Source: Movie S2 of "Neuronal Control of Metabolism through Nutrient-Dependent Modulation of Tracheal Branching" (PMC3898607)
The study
The authors ask how diet and the nervous system relate to growth of the oxygen-delivering tracheal tubes in Drosophila, using genetics, metabolic assays and live imaging. Ilp7 neurons are central neurons that make an insulin-like peptide; some send axons to the hindgut.

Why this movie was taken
Low oxygen is a known trigger of tracheal branching, so Ilp7 neurons were recorded in a living, glued-down third-instar larva (72 h after egg laying) in a microfluidic chamber while the gas was switched between 21% and 1% O2, every 120 s. Ilp7-GAL4 drives the calcium sensor GCaMP3 and a red membrane protein (myr-mRFP); only the GCaMP channel is shown. The bright spots should be Ilp7 cell bodies. Colour is probably the paper's false-colour scale: red is low calcium, yellow/white high. Wide-field, 40x, one image per 0.5 s. Single panel; no clock, scale bar or gas label is visible in the first and last frames, and the switch times in the file are not given. File identified from supplement order and caption.

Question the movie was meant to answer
Does calcium in Ilp7 cell bodies change when oxygen changes, and if so when, in which cells and for how long?

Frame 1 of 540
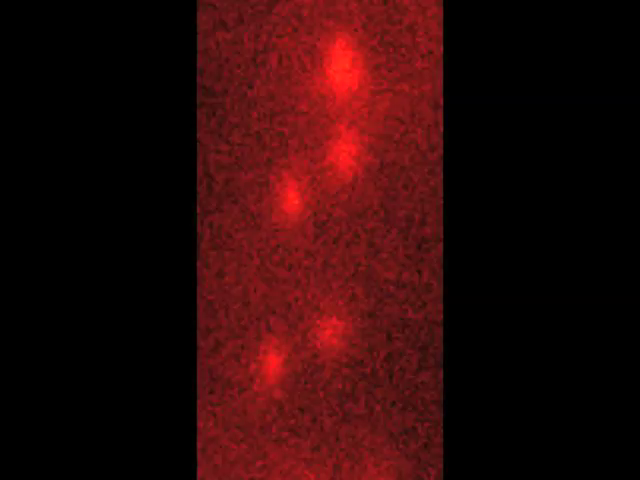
The Ilp7 neurons appear to be resting, with low cytosolic calcium. Five probable cell bodies stand out, three grouped toward one end of the field and two toward the other, and GCaMP3 in all of them sits at the low end of the presumed calcium scale. One cell in the group of three is brightest, but sensor expression, depth in the tissue or overlap with a neighbour could explain that as easily as higher calcium. Their blurred outlines reflect wide-field imaging through an intact larva, so axons and hindgut terminals cannot be followed here.

These central neurons make an insulin-like peptide, and some send axons to the hindgut. In peptidergic neurons generally, firing opens voltage-gated channels, and the calcium that enters drives vesicle release; somatic calcium is therefore an indirect readout of activity, not of secretion. Oxygen normally reaches such tissue as gas through the tracheae, so a drop in chamber oxygen could reach the neurons quickly. Other work shows that some fly neurons sense hypoxia through atypical guanylyl cyclases; whether Ilp7 cells sense it themselves, receive input from sensors or simply suffer energy stress is open. The gas is probably still 21% O2, though nothing in the frame confirms it.

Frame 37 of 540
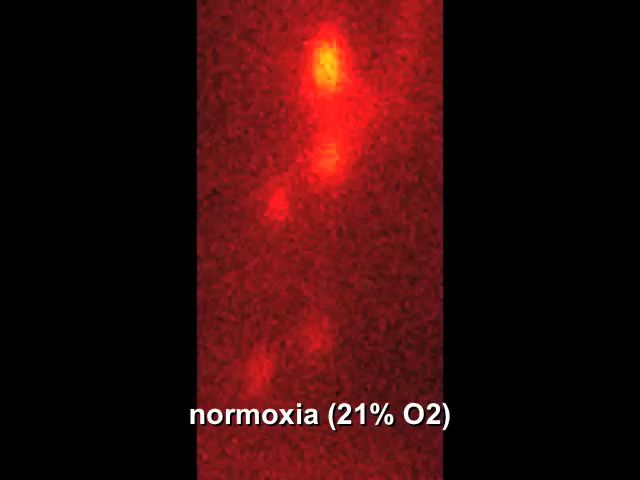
The Ilp7 neurons are not silent in normal air: the on-screen label now confirms 21% O2, yet GCaMP3 in the brightest cell of the group of three rises over a few seconds, falls back near its starting level, then rises again. "Resting" was therefore too simple for this cell. Its neighbour follows a different course: it barely changes at the first peak, dips as that rise decays, and then brightens slightly ahead of the second. The third cell and the distant pair show no comparable rise; the pair ends somewhat dimmer.

If the brightening is calcium, a brief burst of firing or synaptic drive probably admits calcium through voltage-gated channels, and pumps and exchangers then clear it over seconds. Body-wall movement or focus drift could also contribute, since the cells shift position and haze spreads between the two brightening cells, perhaps from out-of-focus neurites. Without the myr-mRFP reference these cannot be separated. Any hypoxia response must exceed this fluctuating baseline.

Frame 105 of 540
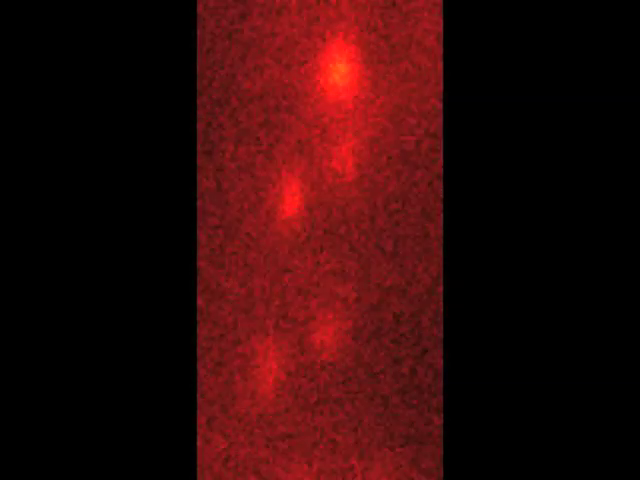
The Ilp7 neurons keep giving brief, separate calcium transients in normal air without settling at a new level, so no sustained response has begun. After its last rise decays, the brightest cell flares three more times, the last highest so far, and falls back within seconds each time. Its neighbour makes only a small rise with the first of these and then fades. The earlier impression that fluctuation was largely confined to these two cells was too narrow: the third cell brightens three times, most strongly with the first flare of the brightest cell and again with its last. The inner cell of the distant pair brightens modestly just after the first and with the last, while the outer one gives slight rises in between.

The brief rises could be calcium entering during spontaneous firing or partly shared synaptic drive and then being cleared. However, the paired brightening, alternation within the distant pair and shifting cell outlines could also come from the nerve cord tilting through focus as the larva strains, so I would not infer coupling. The 21% O2 label has gone but no hypoxia label replaces it; the gas is probably unchanged, making this an extended baseline.

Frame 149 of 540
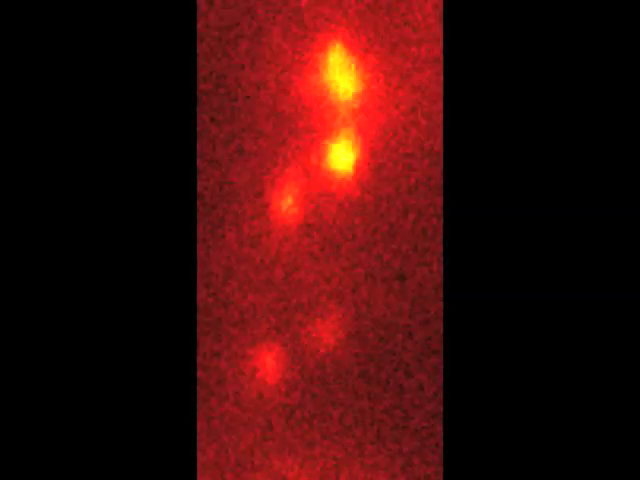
The neighbour now joins the brightest Ilp7 neuron in a strong transient: GCaMP3 in the two climbs together over about eight frames. This is the neighbour's highest level so far and a clear departure from its quiet baseline, whereas the brightest cell stays within the range of its earlier flares. Just before this the brightest cell was near its usual range, and the neighbour had recovered from its fade and was steady. The third cell and the outer distant cell rise modestly and slightly later, while the inner distant cell stays dim, so the response is not uniform.

A synchronous calcium influx, from burst firing or a shared input, is the likeliest cause. Refocusing alone should sharpen the cells, yet the haze around and between them brightens too, perhaps from out-of-focus neurites or scattered light; movement still cannot be excluded.

Earlier in the interval the third cell flared and decayed with a smaller rise in the inner distant cell, repeating their previous pairing. That hints at common drive or recurring tilt. No gas label is visible, so this surge cannot yet be assigned to hypoxia; whether it persists will matter.

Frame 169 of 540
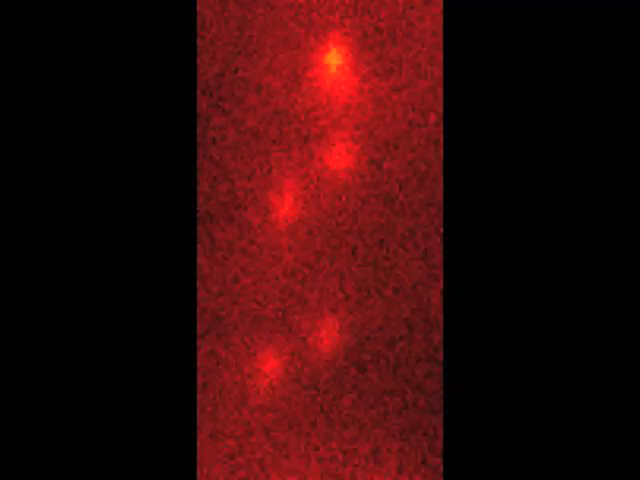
The surge was a transient, not the start of a new activity state: GCaMP3 in the brightest cell and its neighbour falls most of the way back within about eight frames, then drifts lower. At roughly two-thirds of a second per frame that is about 5 s, compatible with calcium pumps and exchangers clearing the cytosol after a brief burst, plus the sensor's own slow unbinding.

The cells do not decline in step. The brightest cell drops first and partly rebounds once, its neighbour holds on slightly longer, and the third and outer distant cells are still bright as that fall begins. The inner distant cell brightens modestly instead. This staggering argues against a uniform illumination change, though tilt through focus remains possible.

The brightest "cell" may be two overlapping bodies or a soma plus neurite, since its lower part flared and faded while its upper part persists. With no legible gas label, hypoxia cannot be credited; a spontaneous burst remains plausible.

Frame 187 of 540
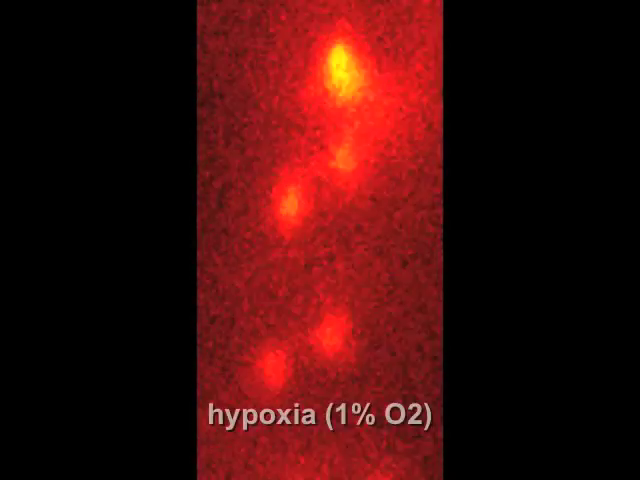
The Ilp7 neurons brighten together just as the chamber is labelled 1% O2, the first rise here to coincide with hypoxia. About 4 s after the label starts to appear, GCaMP3 in the brightest cell jumps within one frame, its neighbour rises more modestly, and both cells of the distant pair brighten by similar amounts. The third cell had already climbed as the label was first becoming visible, so either its rise is unrelated or the label only roughly marks gas arrival.

If oxygen falls fast through the tracheae, hypoxia-sensing neurons could excite Ilp7 cells, or Ilp7 cells could depolarize themselves, opening calcium channels. Failing ATP-driven calcium clearance would probably build more slowly than this jump. However, a surge in two of these cells occurred before the label, and haze spreads lopsidedly beside the brightest cell, so spontaneous bursting or a hypoxia-triggered body movement remains possible. Persistence will help decide. The label appears 180 frames after the start, so if it ends a 120 s baseline each frame spans about 0.67 s.

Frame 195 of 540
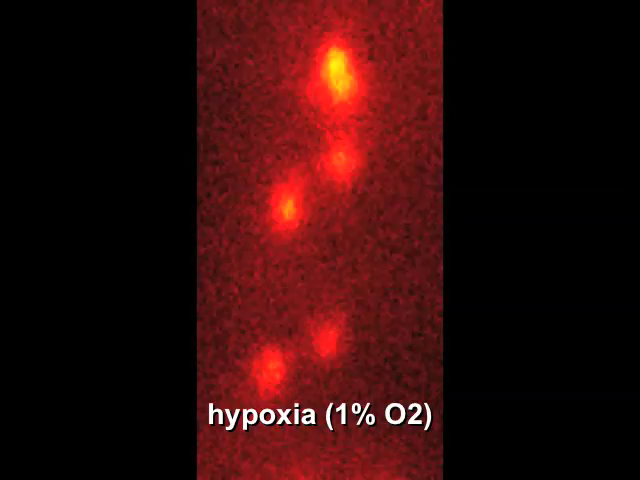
The Ilp7 neurons complete a coordinated calcium transient within seconds of the hypoxia label, rather than entering a sustained state. GCaMP3 in all three grouped cells climbs steeply for about three frames, the brightest reaching the top of the presumed scale. In the distant pair, the cell nearer the group rises clearly and the other less. Over the next five frames, about 3 s, the grouped cells fall back to near or below their level at the start of this interval.

The tissue background away from the cells changes too, dimming by about a fifth over roughly 5 s. Green flavoprotein fluorescence falls when mitochondria lack oxygen in mouse cortex (PMC6125806), so this is probably a sign that low oxygen has reached the tissue, though a focus change could also dim it.

A fast rise and slower fall in the cells fit calcium entry followed by clearance and sensor unbinding; steady accumulation from ATP failure is not seen. The participation of all three grouped cells suggests shared drive, possibly from oxygen sensors. The lopsided haze fades while the somata peak, so out-of-focus neurites may have led, or a movement brought the somata into focus. One burst beside a spontaneously active baseline does not yet establish a hypoxia response; recurrence under 1% O2 would strengthen it.

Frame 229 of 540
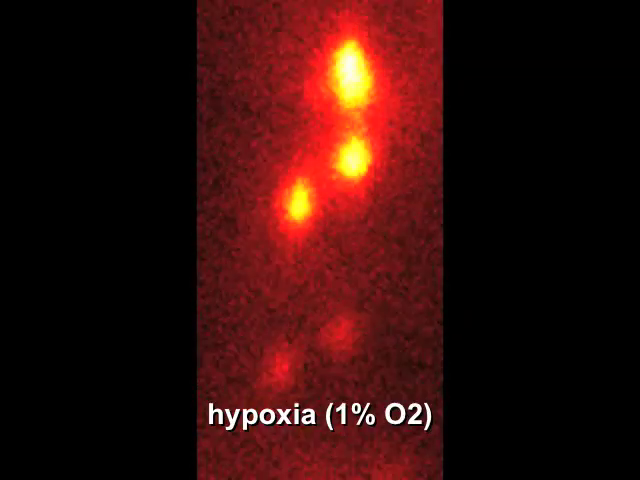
The Ilp7 neurons become active again under 1% O2, in a staggered order. All five cells first stay low or dim, apart from a small rise in the outer distant cell. About 20 s after the label began, the third cell and the distant pair brighten together, the outer distant cell to its strongest level so far, while the brightest cell and its neighbour give only a slight rise. As the pair fades, the brightest cell and neighbour begin a steep climb, from about 27 s after the label, that takes both near the top of the scale in some 5 s. The third cell dips, then rises again. The group now matches its first hypoxic burst and exceeds any level in the baseline.

This is the recurrence I wanted, so hypoxia-driven calcium entry is now more convincing, probably through sustained firing or repeated bursts. The staggered onsets suggest that input reaches different cells at different times. General illumination or whole-tissue energy failure would not easily dim the distant pair meanwhile. Tilt through focus could contribute to that opposition, but is less able to explain the strong brightening of both cells and the haze between them. How long it lasts is still unknown.

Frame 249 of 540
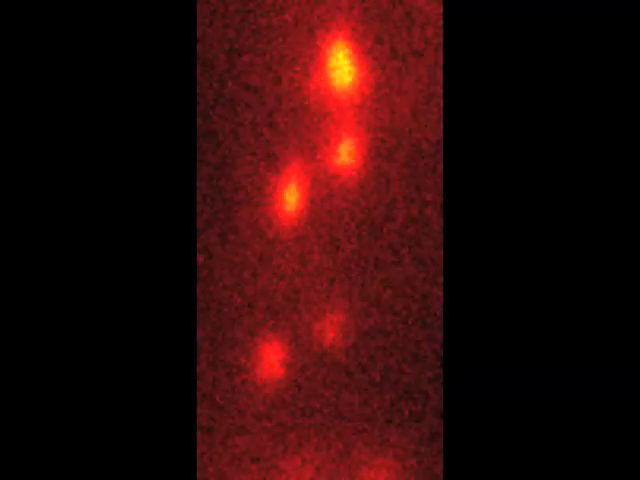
The Ilp7 neurons take this hypoxic episode to the strongest shared activity so far, and it proves to be two bursts about 7 s apart rather than one. All five cells brighten at first, and GCaMP3 in the brightest cell holds the top of the scale for about 4 s, where saturation may hide further change. Within about 2 s all five are dimmer than at that peak. The third cell and the neighbour then rebound sharply, and the brightest cell follows within a frame or two, nearly regaining the top of the scale. The group fades again over about 4 s.

Renewed firing before calcium is fully cleared would explain this repeated rise, and the repeated falls show that clearance still works, again weakening energy failure. The dip shared by all five cells could be a common pause in drive or a brief focus shift. The distant pair does not share the second burst: its inner cell keeps dimming while the outer one holds a modest level, so their input may differ. The hypoxia label has faded, but the gas is probably still 1% O2, so the decline should not be read as reoxygenation.

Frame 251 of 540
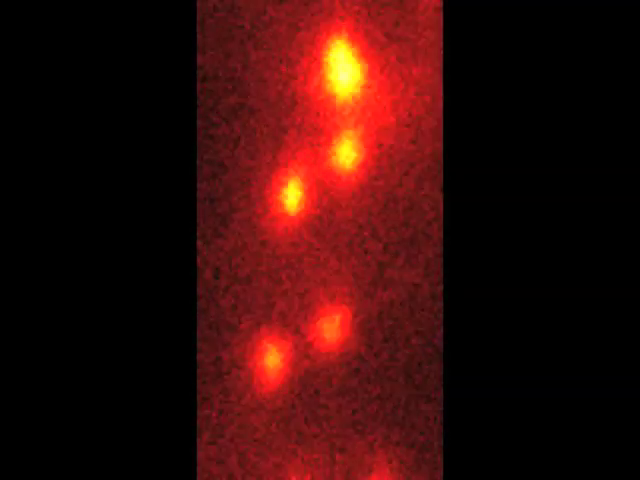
The Ilp7 neurons fire up again almost at once, so the decline just described was a pause within the hypoxic activity. GCaMP3 rises in all five cells within two frames, about 1.3 s, and the brightest cell climbs back toward the top of the scale. The inner distant cell shows a clear early rise and the outer one climbs at both steps, while the brightest and third cells change little at first and then jump together with the neighbour.

Calcium probably re-enters during a new burst shared across the population, about 47 s after the 1% O2 label appeared. Repeated bursting fits continuing drive from oxygen sensors, or from the cells themselves, better than failing calcium clearance. As in the first burst, lopsided haze beside the group brightens before its somata peak, suggesting out-of-focus neurites became active first. However, the inner distant cell also becomes more compact, so refocusing by a body movement may exaggerate the synchrony.

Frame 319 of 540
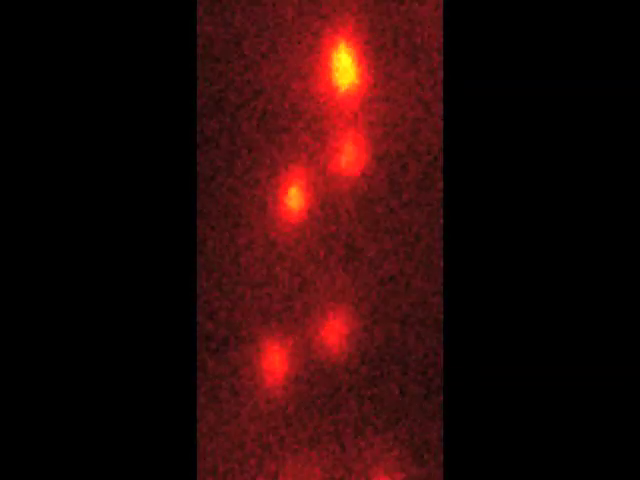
The Ilp7 neurons run a train of bursts on a raised calcium floor under probable hypoxia, then all drop together. For roughly 40 s the grouped cells rise and fall largely in step about every 5 to 9 s; GCaMP3 in the brightest cell reaches the top of the scale each time, and the neighbour falls furthest between bursts. Even in these troughs the group's mean stays above its strongest baseline surge. The distant pair fluctuates too, its inner cell partly following the group and the outer one often out of step.

Firing probably comes in repeated volleys, with calcium entering again before clearance is complete. Repeated returns to peak argue against steady bleaching or a response that simply ran down. The interval lies within the range of fictive forward crawling waves in the isolated larval nerve cord (8.1 ± 2.8 s, PMC4637366), so motor circuits could pace it, but that is a guess.

Over the last few seconds all five cells then dim, the neighbour most clearly, while the brightest stays well up the scale. At about 92 s after the 1% label this probably precedes reoxygenation, so a shared pause or adaptation is likely, although the haze fades too and a focus shift could contribute.

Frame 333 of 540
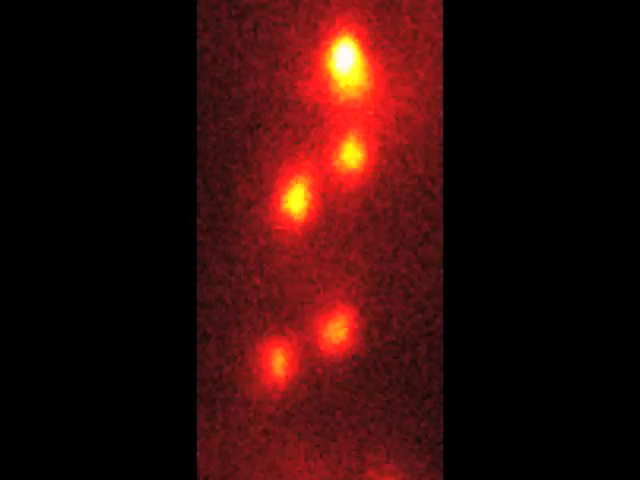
The Ilp7 neurons restart their calcium activity after a brief pause, so adaptation now looks less likely than an interruption of continuing drive. The gas is probably still 1% O2, about 101 s after the label appeared. The neurons do not recover together: GCaMP3 in the neighbour and third cell rises first, over about 4 s, while the brightest cell is still dimming. The brightest then climbs from its low point to the top of the scale in about 4 s, as the neighbour dips and rebounds. By the end all five cells are up, the distant pair less strongly.

Calcium probably re-enters as each cell resumes burst firing, with cell-specific input or excitability setting when it restarts. Failing clearance would not readily produce such a sequence of falls and rises.

In the brightest "cell", the lower part fades further than the upper before both recover, again suggesting overlapping bodies or a neurite. Tilt could mimic this and some of the staggering, but less easily the final rise in all five.

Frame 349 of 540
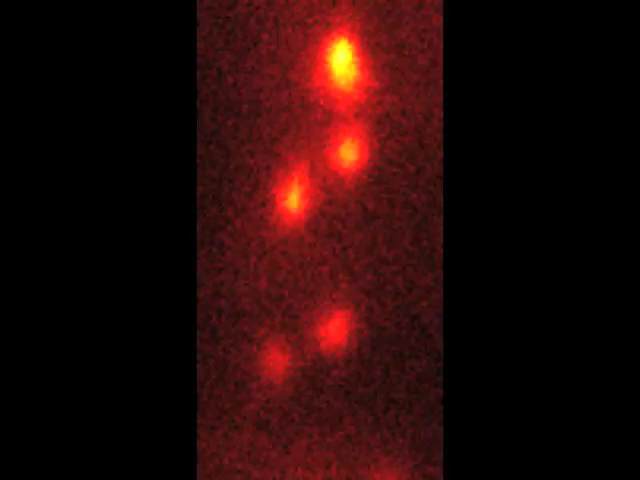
The Ilp7 neurons build another hypoxic burst and then lose much of it at once, about 112 s after the 1% O2 label and probably still before reoxygenation. GCaMP3 in the neighbour holds steady for about 2 s, climbs to near the top of the scale within about 3 s and stays there for a few more, while the brightest cell stays at the top, where saturation may hide change, and the third cell remains high. The distant pair peaks early and is already declining, the outer cell further, so the two clusters again follow different courses.

All three grouped cells then fall within 2 to 3 s, and the distant pair ends dimmer still. A common pause in drive would let clearance lower calcium in every cell, as in the previous pause. The cell bodies dim without broadening, which argues against simple defocus, but the surrounding haze fades too and a body movement could contribute. The brightest cell remains well up the scale, so calcium is not cleared completely. Whether activity restarts before oxygen returns will separate a pause from decline.

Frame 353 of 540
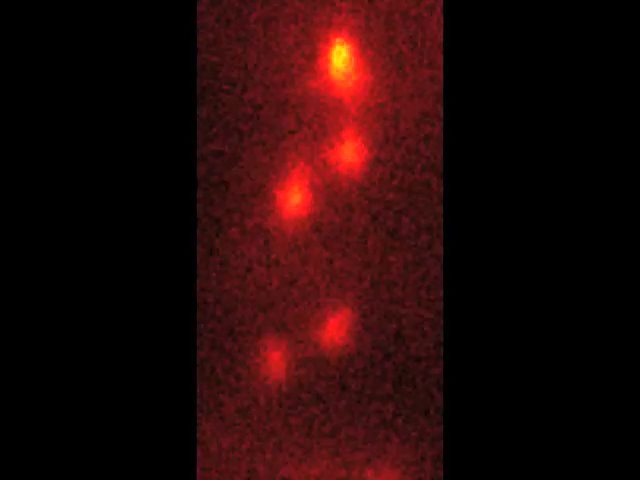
The Ilp7 neurons keep clearing calcium with no new burst, about 115 s after the 1% O2 label and probably still before reoxygenation. Over roughly 2.7 s, GCaMP3 in the neighbour and third cell falls mostly in the first two to three frames and then levels off, while the brightest cell declines more gradually throughout, its lower part fading along with its core. The distant pair was already low: its inner cell dims slightly further and the outer barely changes.

A smooth fall that slows toward a lower level is what pumps and exchangers would produce once firing drops, blurred by the sensor's own unbinding. The brightest cell stays well above the others, perhaps because it still fires or began with more calcium or sensor. The cells keep their places, although the neighbour softens slightly, so movement is a weaker but not excluded explanation here, and the unequal timing argues against a change in illumination. This could still be another pause between bursts, as earlier ones reversed within seconds.

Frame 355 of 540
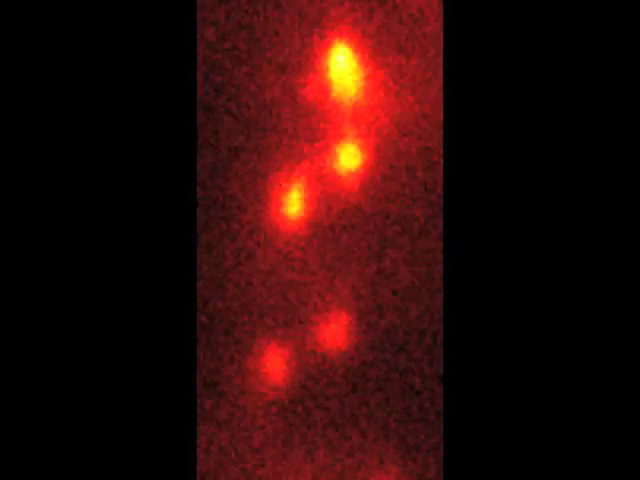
The Ilp7 neurons fire up again about 116 s after the 1% O2 label, so the smooth fall just described was another pause, not the end of the hypoxic activity. GCaMP3 starts up in the neighbour, the third cell and the brightest cell within the same frame, about 0.67 s. The neighbour and third cell make most of their rise in that step and gain less in the next, while the brightest climbs by similar amounts at both. The outer distant cell brightens mainly at the first step, and the inner one rises only slightly, at the second.

So abrupt a shared onset fits a volley of synaptic drive or tight coupling opening calcium channels in the grouped cells, faster than the staggered restart at the previous pause. Restarting from partly cleared calcium also argues against exhaustion. The neighbour's core tightens and the cells shift slightly, so a body movement may add to the jump. However, the haze between the brightest cell and neighbour rises at the same time, which refocusing alone would not readily produce.

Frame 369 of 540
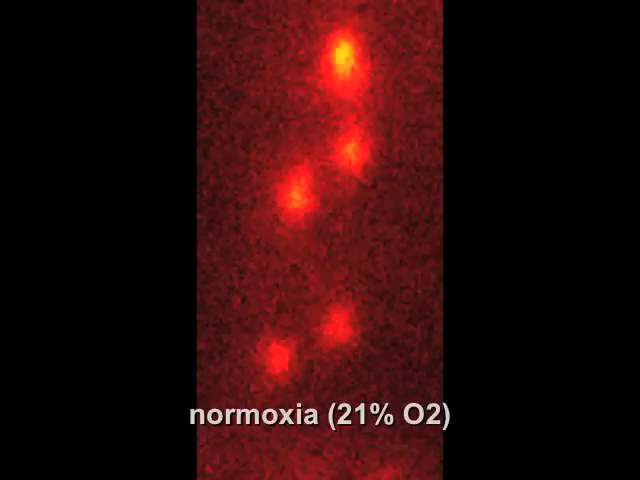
The Ilp7 neurons finish this last hypoxic burst and then lose calcium as oxygen returns. GCaMP3 in the grouped cells peaks within about 1.3 s and stays high for a few seconds, while the inner distant cell peaks later and the outer one fluctuates. The 21% O2 label then fades in, close to 120 s after the 1% label, which confirms that the preceding pauses came before reoxygenation. Over the next 4 to 5 s all five cells dim: the third cell begins early, the neighbour drops most steeply, and the brightest keeps a raised core.

Restored oxygen reaching the tissue through the tracheae could remove excitatory drive from oxygen sensors, or from the Ilp7 cells' own sensing, letting pumps and exchangers clear calcium. The timing fits, but equally fast falls occurred under 1% O2 and reversed, so this one could be another pause. A small shift of the cells may contribute to the dimming. Only continued low calcium in normoxia would show that the hypoxic state has ended.

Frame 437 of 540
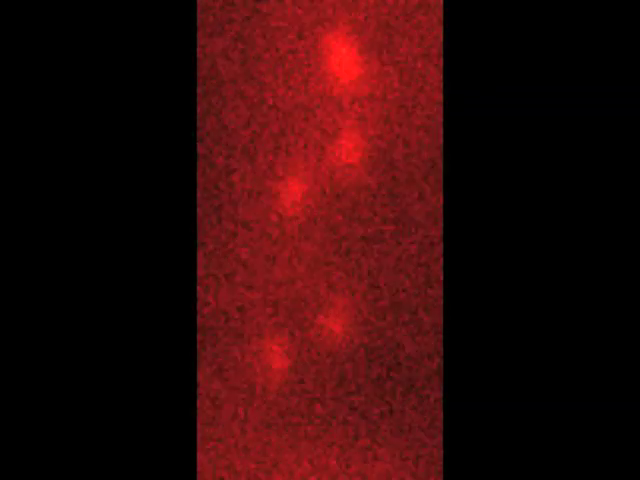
The Ilp7 neurons stay quiet once oxygen returns, so the fall at the 21% O2 label now looks like the end of the hypoxic activity rather than another pause. GCaMP3 drops smoothly in all five cells, mostly within about 15 s: the distant pair completes most of its remaining fall first, the neighbour nearly as fast, and the brightest cell last. All then remain low for roughly another 30 s with no burst in any cell, much longer than the hypoxic pauses.

Loss of excitatory drive, from oxygen sensors or the cells' own sensing, would let pumps and exchangers clear calcium and keep it low. Bleaching would not easily produce so early a fall followed by a plateau.

The tissue background moves the opposite way, climbing back over some 50 s to its level before hypoxia. That reversal fits mitochondrial flavins becoming oxidized, and so fluorescent, again as oxygen refills the tissue, though this is an inference. The cells therefore dim against a rising background, which makes their edges look softer without clear broadening.

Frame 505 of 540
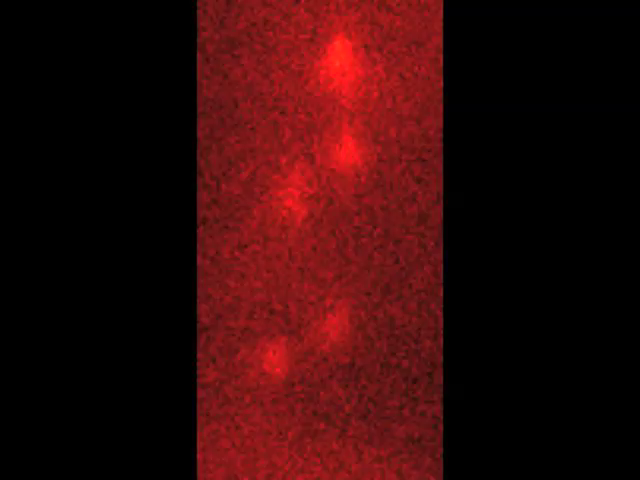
The Ilp7 neurons remain quiet about 96 s after the 21% O2 label, with no burst in any cell throughout this interval. Because this lasts far longer than any hypoxic pause, it strengthens the view that restored oxygen removed the excitatory drive and let the cells hold calcium low.

The clearest gradual change is in the neighbour, where GCaMP3 creeps up over roughly 30 s, somewhat beyond the slowly brightening background, and ends near its level in the first normoxic period. The distant pair drifts up slightly too. The brightest cell stays below its earlier floor, and the third cell dims and spreads slightly, with a sharper dip when a brief movement blurs it before it partly recovers. Weak tonic firing could raise calcium in the neighbour, but the opposite trend in the third cell could equally reflect slow tilt through focus.

The cells are also calmer than in the first normoxic period, when the brightest one flared repeatedly. The background has returned to its starting level, so bleaching is not the obvious reason; post-hypoxic suppression is possible, but a focus change cannot be excluded without the myr-mRFP reference.

